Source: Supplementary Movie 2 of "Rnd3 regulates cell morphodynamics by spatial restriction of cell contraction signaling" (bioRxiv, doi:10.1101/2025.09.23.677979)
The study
The authors use rapid chemical and light-based perturbations in living A431 cells to test how the GTPases RhoA, Rac1 and Rnd3 affect one another.

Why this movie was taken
It tests signalling from RhoA to Rnd3. One A431 cell is filmed by TIRF, which favours fluorescence close to the attached membrane, in three panels. Left, "Rho perturbation": constitutively active RhoA (Q63L) tagged with mTurquoise2; a small-molecule dimerizer (SLF'-TMP) is used to recruit it to a plasma membrane anchor, and a competitor (TMP) to release it. Middle, "Control response": mCherry alone, expressed at low level. Right, "Rnd3 response": low-level mCitrine-Rnd3, whose membrane association is taken as Rnd3 activity. By the protocol, dimerizer is added 10 min into filming (about 0:00 on the clock) and competitor 20 min later. Frames are 20 s apart, from -10:00 to 39:40 min:s. Scale bar 10 µm. Images look blocky because 8x8 pixels were averaged into one to reduce noise.

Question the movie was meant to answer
Does recruiting active RhoA to the plasma membrane, and then releasing it, change the Rnd3 signal there relative to the control, and if so when?

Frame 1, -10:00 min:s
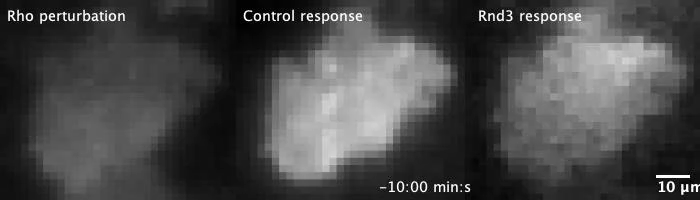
RhoA and Rnd3 are related GTPases with largely opposing effects on cell contraction. RhoA normally cycles between GDP and GTP; when GTP-bound at the membrane it drives actomyosin contraction through ROCK and formins. Rnd3 does not hydrolyse GTP appreciably, so it is controlled largely by where it sits: its farnesyl tail holds it on membranes, while in other work phosphorylation by kinases including ROCK lets 14-3-3 proteins pull it into the cytosol. Membrane Rnd3 can restrain RhoA through p190RhoGAP and by binding ROCK1. Active RhoA might therefore expel Rnd3, or recruit it as a brake.

The experiment separates these possibilities by carrying Q63L RhoA, locked in its GTP state, to the plasma membrane and later releasing it. Cytosolic mCherry should reveal changes in cell thickness or adhesion that could mimic a Rnd3 response.

Ten minutes before dimerizer, this A431 cell is spread and at baseline. RhoA Q63L is dim and diffuse across the footprint, as expected if most of it is still cytosolic. Rnd3 is already detectable near the attached membrane and is enriched toward one end, a bias mCherry does not clearly share, so the resting cell probably distributes Rnd3 unevenly. A single frame cannot separate membrane-bound Rnd3 from nearby cytosolic protein.

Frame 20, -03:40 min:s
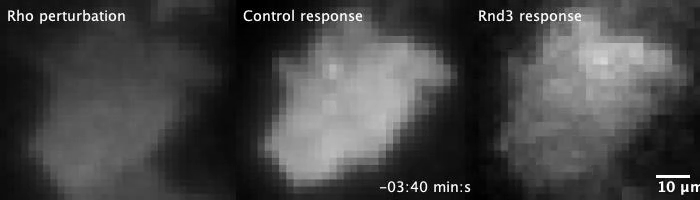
The molecular baseline is steady although the cell is still moving: without dimerizer, RhoA Q63L stays flat and dim, so being locked in the GTP state does not by itself load it further onto the attached membrane. RhoA is already brighter at the end away from Rnd3 than at the Rnd3-rich end, more than mCherry explains, so a shallow opposite gradient exists before any recruitment.

Rnd3 remains enriched toward the same end for more than six minutes at constant average brightness, which strengthens the earlier suggestion of a real bias. Its brightest patches only flicker. Lipid-anchored GTPases generally exchange and diffuse fast enough to even out over minutes, so something probably maintains the bias, such as local retention, local delivery, or Rnd3 on internal membranes close to the attached surface.

One long side of the cell withdraws by roughly 2 to 4 µm and the footprint shrinks by about 4%, so the cell retracts slowly before RhoA is recruited. mCherry in the cell's interior falls only about 2%, perhaps through bleaching. A later response must exceed this drift.

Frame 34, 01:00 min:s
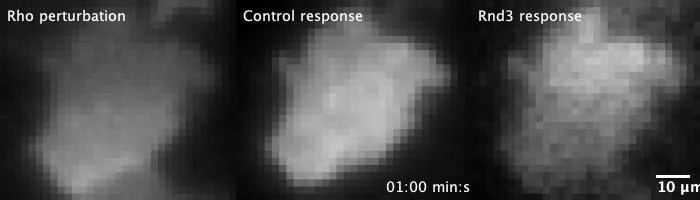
The dimerizer has begun carrying active RhoA to the plasma membrane. RhoA Q63L starts to rise at 0:00 to 0:20 and is about a third above baseline by 1:00, while mCherry gains only about 2%. A thicker or more tightly attached cell would have brightened both, so the rise most likely reflects cytosolic RhoA being captured by the membrane anchor. The delay of tens of seconds probably covers compound mixing, entry and binding to both partners.

RhoA gains most toward the end opposite the Rnd3-rich region, especially along its margin, steepening a gradient already present before dimerizer. Uneven anchor or extra membrane at that edge could explain this; local exclusion by Rnd3 is possible but untested.

Rnd3 keeps its bias and brightens slightly across the footprint, by about 6% between 0:00 and 1:00. This starts with compound addition, before much RhoA has arrived, so a brief disturbance of focus or contact is as likely as recruitment. Rnd3 has not fallen. The cell has not visibly contracted in this interval, so any sustained Rnd3 response must lag RhoA's arrival.

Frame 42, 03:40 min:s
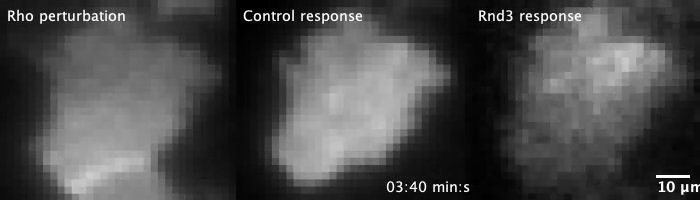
Active RhoA keeps accumulating at the plasma membrane, more slowly than in its first minute, and Rnd3 has begun to decline. RhoA Q63L rises across the whole footprint, reaching roughly 60% above baseline, and most strongly in a sharpening band at the end opposite the Rnd3-rich region. RhoA fluorescence continues beyond this band where mCherry is nearly absent, so the margin is probably a contact with a neighbouring cell that also expresses RhoA. Two apposed membranes, each capturing RhoA, could make the band bright, though local anchor enrichment remains possible.

Rnd3 drops from about 1:20 and by 2:00 to 3:40 averages 6 to 7% below baseline in the cell's interior, while mCherry there stays within 1 to 2%. Thinning or lost contact would have dimmed both, and no such fall occurred before dimerizer. The loss is larger away from the Rnd3-rich patch. This fits Rnd3 leaving the membrane as RhoA loads, perhaps because ROCK phosphorylation lets 14-3-3 extract it, as known in other cells (PMC3690454); the movie does not report that step. The cell shows no clear contraction.

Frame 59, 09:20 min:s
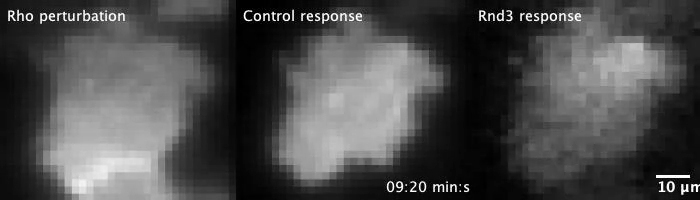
Active RhoA is still loading across the whole attached membrane, only more slowly. By 9:20 RhoA Q63L has risen further over the Rnd3-rich end as well as at the contact with the neighbour, to more than 80% above baseline, so the membrane is not yet saturated. mCherry in the interior stays flat, so added thickness explains neither this rise nor the contact band. Continued capture as dimerizer equilibrates is the simplest reading, with lateral movement into the contact possible as well.

Rnd3 settles at a lower level instead of returning to baseline: in the interior it is about 10% down by 7 to 9 min, while mCherry is unchanged. The loss is strongest away from the Rnd3-rich patch, so the bias becomes steeper. A fall that develops over minutes and then holds fits inhibition of membrane Rnd3 by active RhoA, though a direct effect of the compound is not excluded.

The corner at the Rnd3-rich end draws in by about 2 µm, and the footprint shrinks by a few percent. RhoA-driven contraction could contribute, but margins were already withdrawing before dimerizer.

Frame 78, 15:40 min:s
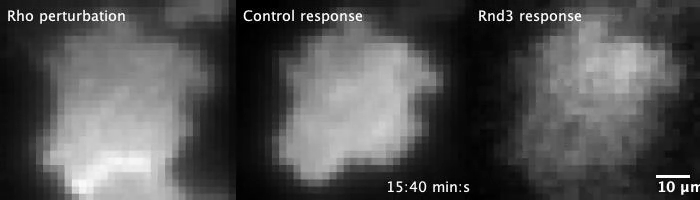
Active RhoA continues to build slowly over the whole attached membrane, gaining roughly another tenth in brightness since 9:20. The Rnd3-rich end, the middle and the contact with the neighbour rise together, and the contact band no longer gains relative to the membrane beside it. Continued capture as dimerizer equilibrates fits this better than redistribution of a fixed anchored pool toward the contact.

Rnd3 remains suppressed. In the interior it stays about 10% below its pre-dimerizer level relative to mCherry, with no further fall. From about 12:40 it creeps up by 2 to 3%, but mCherry rises equally, so slightly more cytoplasm near the substrate or closer contact explains this better than renewed recruitment. The enriched zone widens a little but stays smaller than before dimerizer. Rnd3 inhibition therefore seems to reach a plateau while RhoA is still increasing, as expected if the pathway saturates or only part of the Rnd3 pool is sensitive.

The cell also changes shape: the corner at the Rnd3-rich end withdraws by about another 2 µm, while the flank between it and the contact advances by 2 to 4 µm. This is local remodelling, not overall contraction.

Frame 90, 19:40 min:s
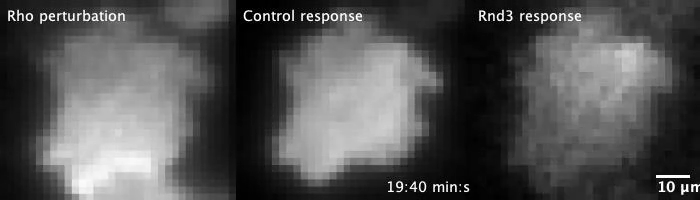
Active RhoA stays loaded on the plasma membrane up to the scheduled competitor addition, with no sign of release yet. RhoA Q63L gains a few percent more, at the Rnd3-rich end as well as near the contact, so loading is close to complete at about twice the starting brightness in the interior. The contact band does not gain relative to the membrane beside it, so there is no sign of further concentration there.

Rnd3 stays low and keeps its bias. Relative to mCherry it remains about 10% below its pre-dimerizer level in the interior, and its brightest patches only move and fade between frames. The suppression has thus lasted most of the loading period without deepening or adapting. If RhoA holds Rnd3 off the membrane, Rnd3 should recover once RhoA is released; if the fall were bleaching, it should not.

The flank between the Rnd3-rich corner and the contact advances slightly further, while the withdrawn corner holds. About twenty minutes of membrane RhoA has reshaped the cell without collapsing it, perhaps because adhesion is strong or effector output is limited.

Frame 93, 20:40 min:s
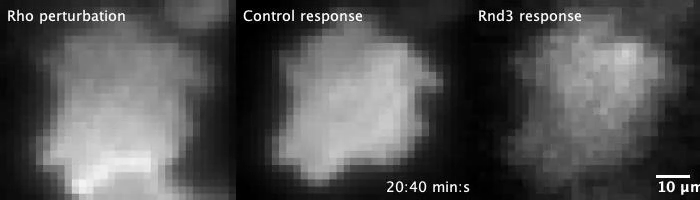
Active RhoA is beginning to leave the plasma membrane, as expected if the competitor is displacing the dimerizer. RhoA Q63L jumps by about 7% at 20:00, comes back down at 20:20 and is below its 19:40 level across the footprint by 20:40, while mCherry has returned almost to its own 19:40 value. Loss of cell contact is therefore a poor explanation. The contact band has lost about the same share of its signal as the membrane beside it, so it shows no delay yet.

The 20:00 jump appears in all three signals at once, by about 7% in RhoA and mCherry and about 20% in Rnd3, and has largely passed within 40 seconds. It most likely reflects a focus or contact disturbance from adding compound, so it should not be read as Rnd3 recruitment.

By 20:40 Rnd3 is only a few percent above its average over the preceding minutes, which is too little to call recovery so soon after the disturbance. Rnd3 keeps its bias, and the outline is unchanged. Less than a minute into release, a slower return of Rnd3 remains possible.

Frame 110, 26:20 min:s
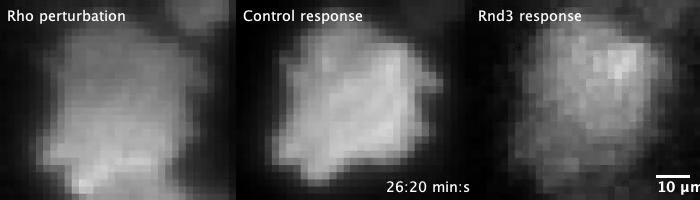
Active RhoA continues to leave the plasma membrane, and Rnd3 returns as it goes. RhoA Q63L falls quickly to about 24:20, when roughly three quarters of its dimerizer-driven gain remains, and then more slowly. The contact band loses the same fraction as the rest of the footprint, so competitor reaches this junction without visible delay. mCherry rises slightly, so loss of adhesion or thinning cannot explain the fall.

Rnd3 climbs in the opposite direction. In the interior it averages about 5% above its late-loading level at 21 to 24 min and about 10% above it around 26:20, while mCherry gains only about 2 to 3%. Its enriched zone looks duller around 22:40 to 23:20, a brief flicker within this rise. Recovery during release argues against bleaching as the cause of the earlier loss and supports reversible inhibition of membrane Rnd3 by active RhoA. It also runs against RhoA recruiting Rnd3. The return over several minutes may reflect dephosphorylation and reinsertion into the membrane, neither of which is reported here. The outline is stable, so release causes little visible re-spreading so far.

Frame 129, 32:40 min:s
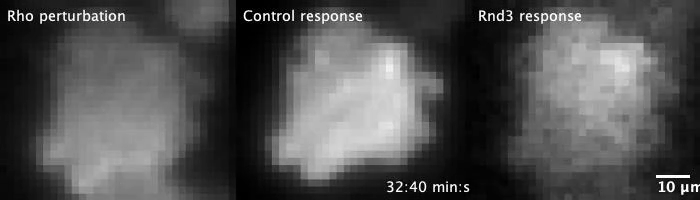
Active RhoA is still leaving the plasma membrane, with about half of its dimerizer-driven gain gone by 32:40. RhoA Q63L in the contact band fades gradually from 26:20 to about 31:00 and then more slowly, in step with the rest of the footprint, and a weaker ridge remains at the contact. The slow phase after 24:20 was therefore not the end of release. Bleaching may contribute, but RhoA kept rising under similar imaging during loading, so it is unlikely to explain most of the loss.

Rnd3 has largely recovered. Its signal in the interior is now above its pre-dimerizer level, but mCherry has risen too; relative to mCherry, Rnd3 is within a few percent of its starting value. Since 26:20 the two have brightened almost in parallel, so closer contact or local thickening explains most of the newest Rnd3 gain. The useful sign of reversal is the earlier part, when Rnd3 rose faster than mCherry.

The flank between the Rnd3-rich corner and the contact creeps outward by about 2 µm, so the cell re-spreads slightly there while RhoA falls.

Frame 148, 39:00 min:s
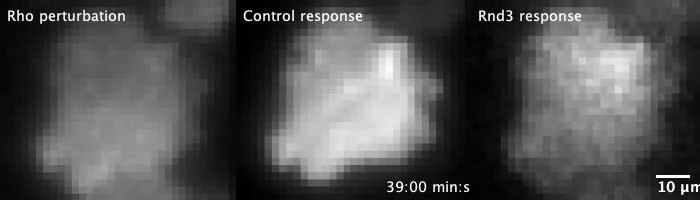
Active RhoA is approaching the end of its release from the plasma membrane. RhoA Q63L dims only slightly further, and the ridge at the contact with the neighbour nearly merges into the gradient around it. A little over half of the dimerizer-driven gain has gone by raw signal, and about three quarters if rising mCherry means that more cytoplasm now lies near the substrate. Some RhoA probably remains anchored, with bleaching perhaps adding to the slow tail.

Rnd3 holds its recovered level. Its patch brightens by a few percent from about 37:00, but mCherry brightens at least as much at that corner and along the adjoining side, so this late gain adds no evidence of recruitment. Relative to mCherry, Rnd3 levels off just below its pre-dimerizer value.

Nearly twenty minutes after scheduled competitor addition, Rnd3 has thus come back most of the way as RhoA left. The advancing flank extends slightly further, and the footprint is somewhat larger than at competitor addition. Relaxed contractility could permit this, but ordinary spreading fits too.

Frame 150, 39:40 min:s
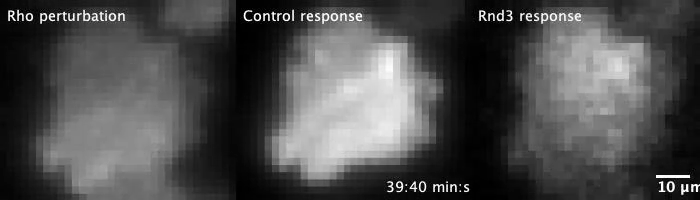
The cell ends the movie close to a steady state, with much of the dimerizer-held RhoA gone from the plasma membrane but not all. RhoA Q63L barely changes over these 40 seconds, remains above its pre-dimerizer brightness and keeps a shallow gradient toward the neighbour contact.

Rnd3 keeps its bias. Its patch flickers at 39:20, and at 39:40 Rnd3 drops by about 9% across the footprint while mCherry stays bright. One frame is too little to call a new response, and a dip this uniform and abrupt is probably noise.

For this cell, the sequence is RhoA loading, Rnd3 falling by about 10% relative to mCherry within several minutes, a sustained low, and most of the loss recovered as RhoA is released. That supports active RhoA inhibiting membrane association of Rnd3, modestly and reversibly, and argues against RhoA recruiting Rnd3 as a brake. Because Rnd3 can restrain RhoA, such inhibition would make the two mutually antagonistic. The effect is small, mCherry drifts upward late, and compound addition itself disturbs the signals, so averages over many cells and a non-signalling RhoA control are needed.

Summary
RhoA Q63L is locked in its GTP state, so this experiment controls where active RhoA sits. Rnd3 is controlled largely by membrane binding, and mCherry reports thickness and adhesion. Before dimerizer (-10:00 to 0:00), RhoA was dim, with a shallow gradient opposite to the Rnd3 bias, and one side of the cell was already withdrawing. Dimerizer captured RhoA at the membrane from 0:00 to 0:20, quickly at first and then slowly to about twice baseline by 19:40, with a bright band at the neighbour contact. Rnd3 rose briefly with compound addition, fell from about 1:20, and stayed about 10% below baseline relative to mCherry from about 7 to 20 min. A jump in all three signals at 20:00 accompanied competitor addition. RhoA fell below its loaded level by 20:40, at the same fractional rate across the footprint and contact, and still exceeded baseline at 39:40. Rnd3 recovered between about 21 and 30 min, then rose in parallel with mCherry. The Rnd3-rich corner withdrew by about 4 to 6 µm in all, partly before dimerizer, while the flank beside it advanced by about 8 µm.

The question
Yes, modestly in this cell. Recruiting active RhoA lowers the Rnd3 signal relative to mCherry, outside its baseline range from about 2:00 and near its minimum by 7 to 9 min. Releasing RhoA brings most of it back by 26 to 33 min. Interior mCherry was flat during the fall, and bleaching would not recover, so reversible inhibition of membrane Rnd3 is the best reading; recruitment of Rnd3 by RhoA is not supported. Phosphorylation by ROCK followed by 14-3-3 extraction is a plausible route (PMC3690454), but is not reported here. The effect is small, from one cell. In the companion Rac1 movie, run on the same schedule, Rnd3 also falls after dimerizer, so a compound effect must be excluded with dimerizer plus an inactive cargo.

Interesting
Rnd3 stays enriched at one end throughout, and its loss during RhoA loading is greater elsewhere. The patch may be a protected pool, held by local retention or on internal membranes near the substrate. I am confident in the bias, not its cause; photobleaching recovery, organelle markers and a phosphorylation-resistant mutant would test it.

Rnd3 stops falling while RhoA is still loading, and recovers while over half of the RhoA gain remains. A saturable intermediate such as a kinase, or a threshold, could produce this. The timing is only moderately certain with this noise; graded dimerizer doses and a ROCK inhibitor would test it.

RhoA forms a bright band at the neighbour contact. Two RhoA-loaded membranes may overlap there, or anchor may concentrate at the junction. The band is certain and its origin is not; imaging the anchor alone, and expressing cells beside non-expressing ones, would separate these.

About twenty minutes of membrane RhoA reshapes the cell without collapsing it. Strong adhesion or low effector output could limit contraction, but some retraction preceded RhoA; traction force, myosin light-chain phosphorylation and vehicle-only controls would show how much RhoA contributes.

